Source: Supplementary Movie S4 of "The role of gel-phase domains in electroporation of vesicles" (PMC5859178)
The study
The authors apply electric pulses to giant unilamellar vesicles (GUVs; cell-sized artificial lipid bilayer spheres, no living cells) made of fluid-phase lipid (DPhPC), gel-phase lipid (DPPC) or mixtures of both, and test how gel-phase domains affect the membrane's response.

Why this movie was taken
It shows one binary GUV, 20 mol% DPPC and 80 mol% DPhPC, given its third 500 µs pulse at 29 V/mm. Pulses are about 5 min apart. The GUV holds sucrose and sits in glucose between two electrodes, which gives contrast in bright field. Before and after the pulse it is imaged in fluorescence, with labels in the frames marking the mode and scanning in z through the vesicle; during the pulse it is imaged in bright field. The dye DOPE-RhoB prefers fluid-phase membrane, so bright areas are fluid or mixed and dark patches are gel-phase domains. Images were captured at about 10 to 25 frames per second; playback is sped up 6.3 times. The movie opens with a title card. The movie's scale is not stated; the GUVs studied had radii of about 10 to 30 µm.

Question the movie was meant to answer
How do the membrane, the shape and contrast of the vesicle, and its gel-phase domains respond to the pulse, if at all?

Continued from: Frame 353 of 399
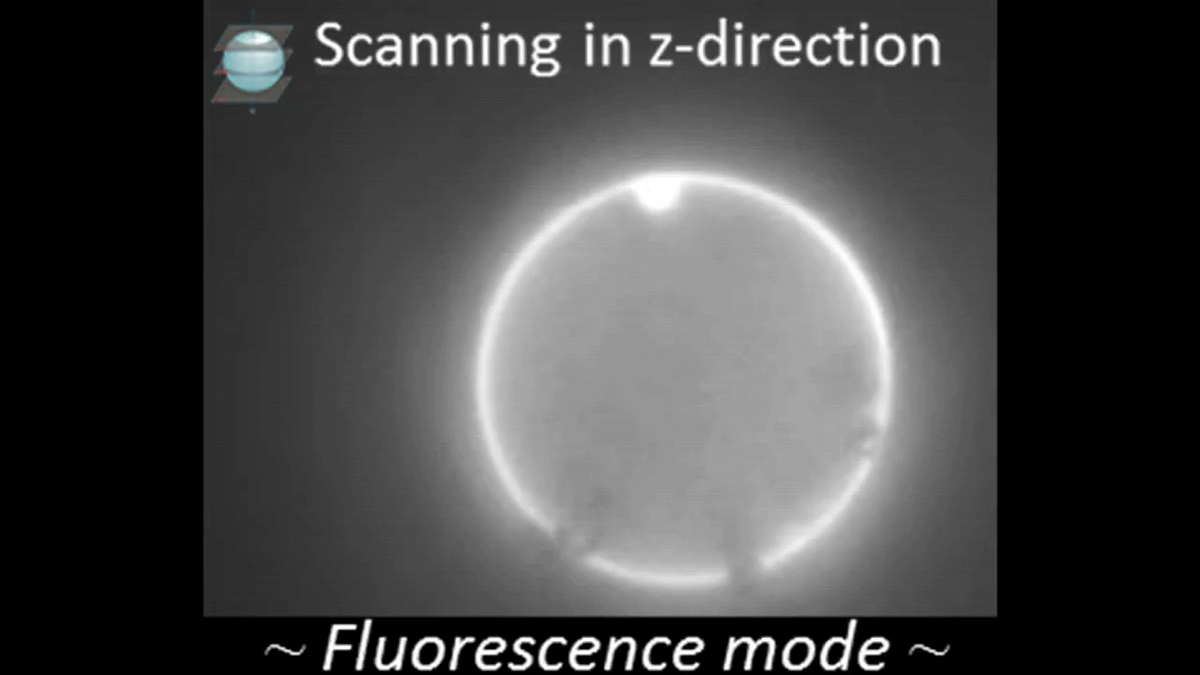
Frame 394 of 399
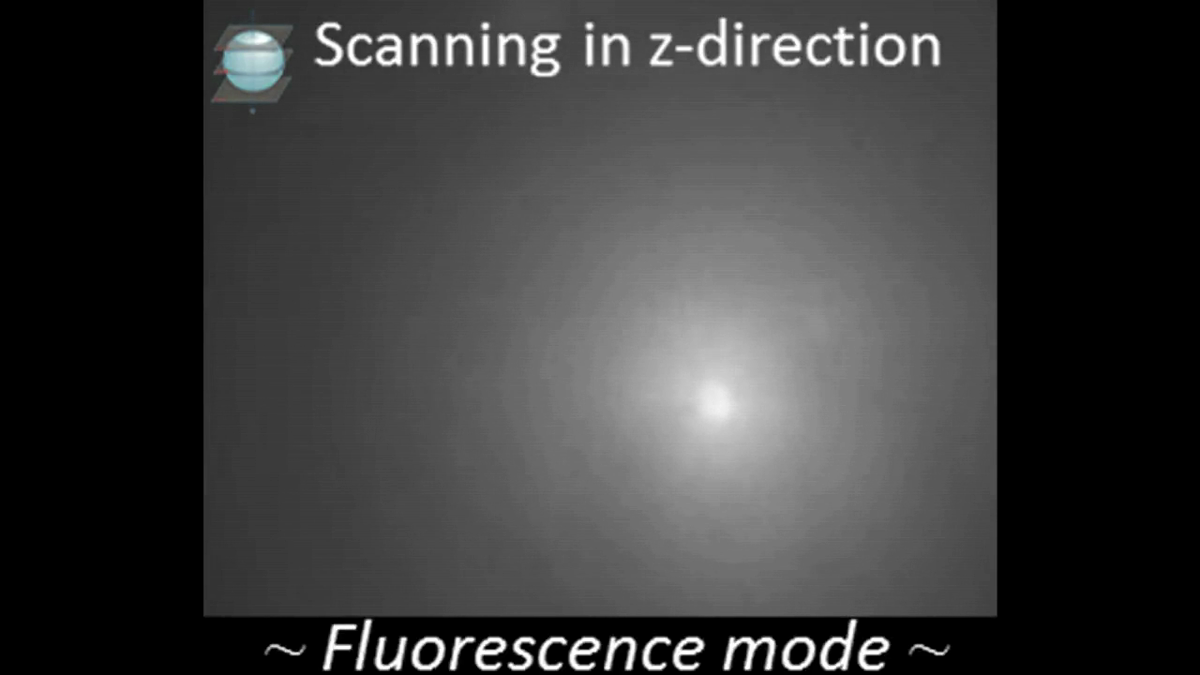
The healed vesicle carries gel in both hemispheres, so my view that gel is concentrated toward the first pole was too simple. Focus crosses a broad belt where fluid membrane is nearly continuous, broken by only a few small DOPE-RhoB gaps, then enters the opposite hemisphere. There, ragged DPPC islands with bright beads between them crowd one flank, and a lone compact island sits across from them. The beads are probably small buds or lipid caught among the domains.

A one-sided cluster of patches also appeared at this end of the scan before the pulse. The resemblance suggests that the gel pattern survived poration, although vesicle rotation prevents matching individual islands.

At this second equatorial crossing the rim again peaks about 1.5% below its pre-pulse width, so the small loss of membrane area is reproducible. The outline then shrinks to a small ring and a steady central glow, much as the first scan began. This is focus leaving the pole, not collapse. Together with the resealed pore and retained sucrose, the evidence points to brief poration and repair at a small cost in membrane, with the solid domains left largely intact.

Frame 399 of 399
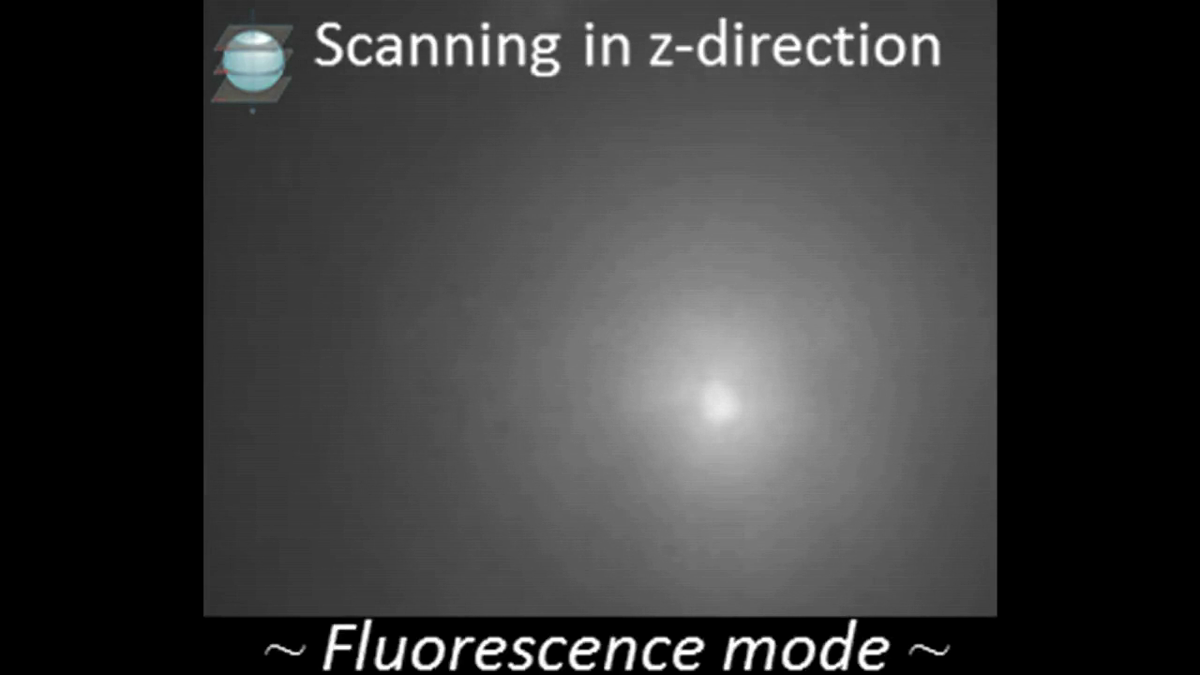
The vesicle shows no visible change as the movie ends. Its DOPE-RhoB glow stays steady and barely shifts, so the membrane is still out of focus beyond the pole. The missing rim and dark patches therefore say nothing about collapse or gel melting, and the earlier slices must carry the conclusion.

Those slices show a bilayer that opened on the side facing the negative electrode, lost a little sucrose, resealed, and kept gel islands in both hemispheres. It ended about 1.5% narrower, or about 3% smaller in area. Most likely, fluid DPhPC gave the membrane a phase that could flow and close the pore, while solid DPPC was too viscous to rearrange much. The pore was caught in a single image, so its lifetime is only bounded, not measured, and the phase lining it was never seen. Where the missing area went is also unseen: it could be shed lipid, hidden folds or released stretch. Slight domain movements remain possible, since the vesicle may have rotated between scans.

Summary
The GUV is a closed lipid bilayer with sucrose inside and glucose outside. Fluid DPhPC-rich membrane forms a continuous sheet around solid-like DPPC-rich islands, which exclude DOPE-RhoB. In the pre-pulse z scan (frames 63–163), the vesicle is round and its ragged islands reappear when focus revisits them, including a compact one near the far pole (frames 116–127). In bright field (frames 164–205), its darker lumen shows that the sugar difference survived the first two pulses, at least in part.

At the third pulse (image held in frames 207–246), a micrometre-scale pore opens on the side facing the negative electrode, and sucrose probably jets out. The field presumably charged the membrane most near that pole until it broke down. The pore has closed in the next new image, probably by line tension pulling fluid lipid across it. The vesicle ends about 1.5% narrower, roughly 3% less membrane area, and then stays round and keeps its contrast to frame 308. Fluorescence (frames 309–399) again shows gel islands in both hemispheres. No clock is visible, so I give frames rather than seconds.

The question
Mostly answered for the membrane. It opens one visible pore and is sealed again in the next recorded image; frame 206, which shows the closed, already smaller vesicle, seems to be that image placed out of order. The contour flattens at the pore, with no visible overall elongation, then returns to a circle. Diameter falls by about 1.5% in one step, and the sharpest equatorial rims in fluorescence (frames 99–101 against 319 and 362) shrink equally, so this is not focus. Contrast changes locally as sucrose escapes, but most remains (frames 247–308).

Gel islands persist before (frames 82–163) and after (frames 309–394), with no sign of widespread melting or mixing. The movie cannot show whether individual islands moved, which phase lined the pore, or its exact lifetime: the vesicle may rotate, bright field hides gel, and the pore is in one image. The companion one-phase vesicles were pulsed at higher fields, so gel's effect on poration is not isolated here.

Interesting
First, the vesicle loses area in one step and then stops. The all-fluid vesicle of Movie S1, at 97 V/mm, instead keeps shrinking after its pulse, by about 15% in radius. The missing 3% here could be shed lipid or released stretch. I am confident of the shrinkage, not of its cause. Pulsing vesicles held at known tension, and tracking shed dye, would separate these.

Second, only the side facing the negative electrode visibly opens, about 10° off the pole. A transmembrane bias could favour that side, or a weak site such as a gel edge could choose it. I am confident of the asymmetry in this image only. Reversing polarity on many vesicles, with fast fluorescence imaging, would help.

Third, some gel islands are forked or hooked around fluid inlets and keep those shapes as focus revisits them (frames 335–349). This probably records branching growth or islands sticking together. I am fairly sure of the shapes. Varying the cooling rate, then warming through DPPC melting, would test their origin.

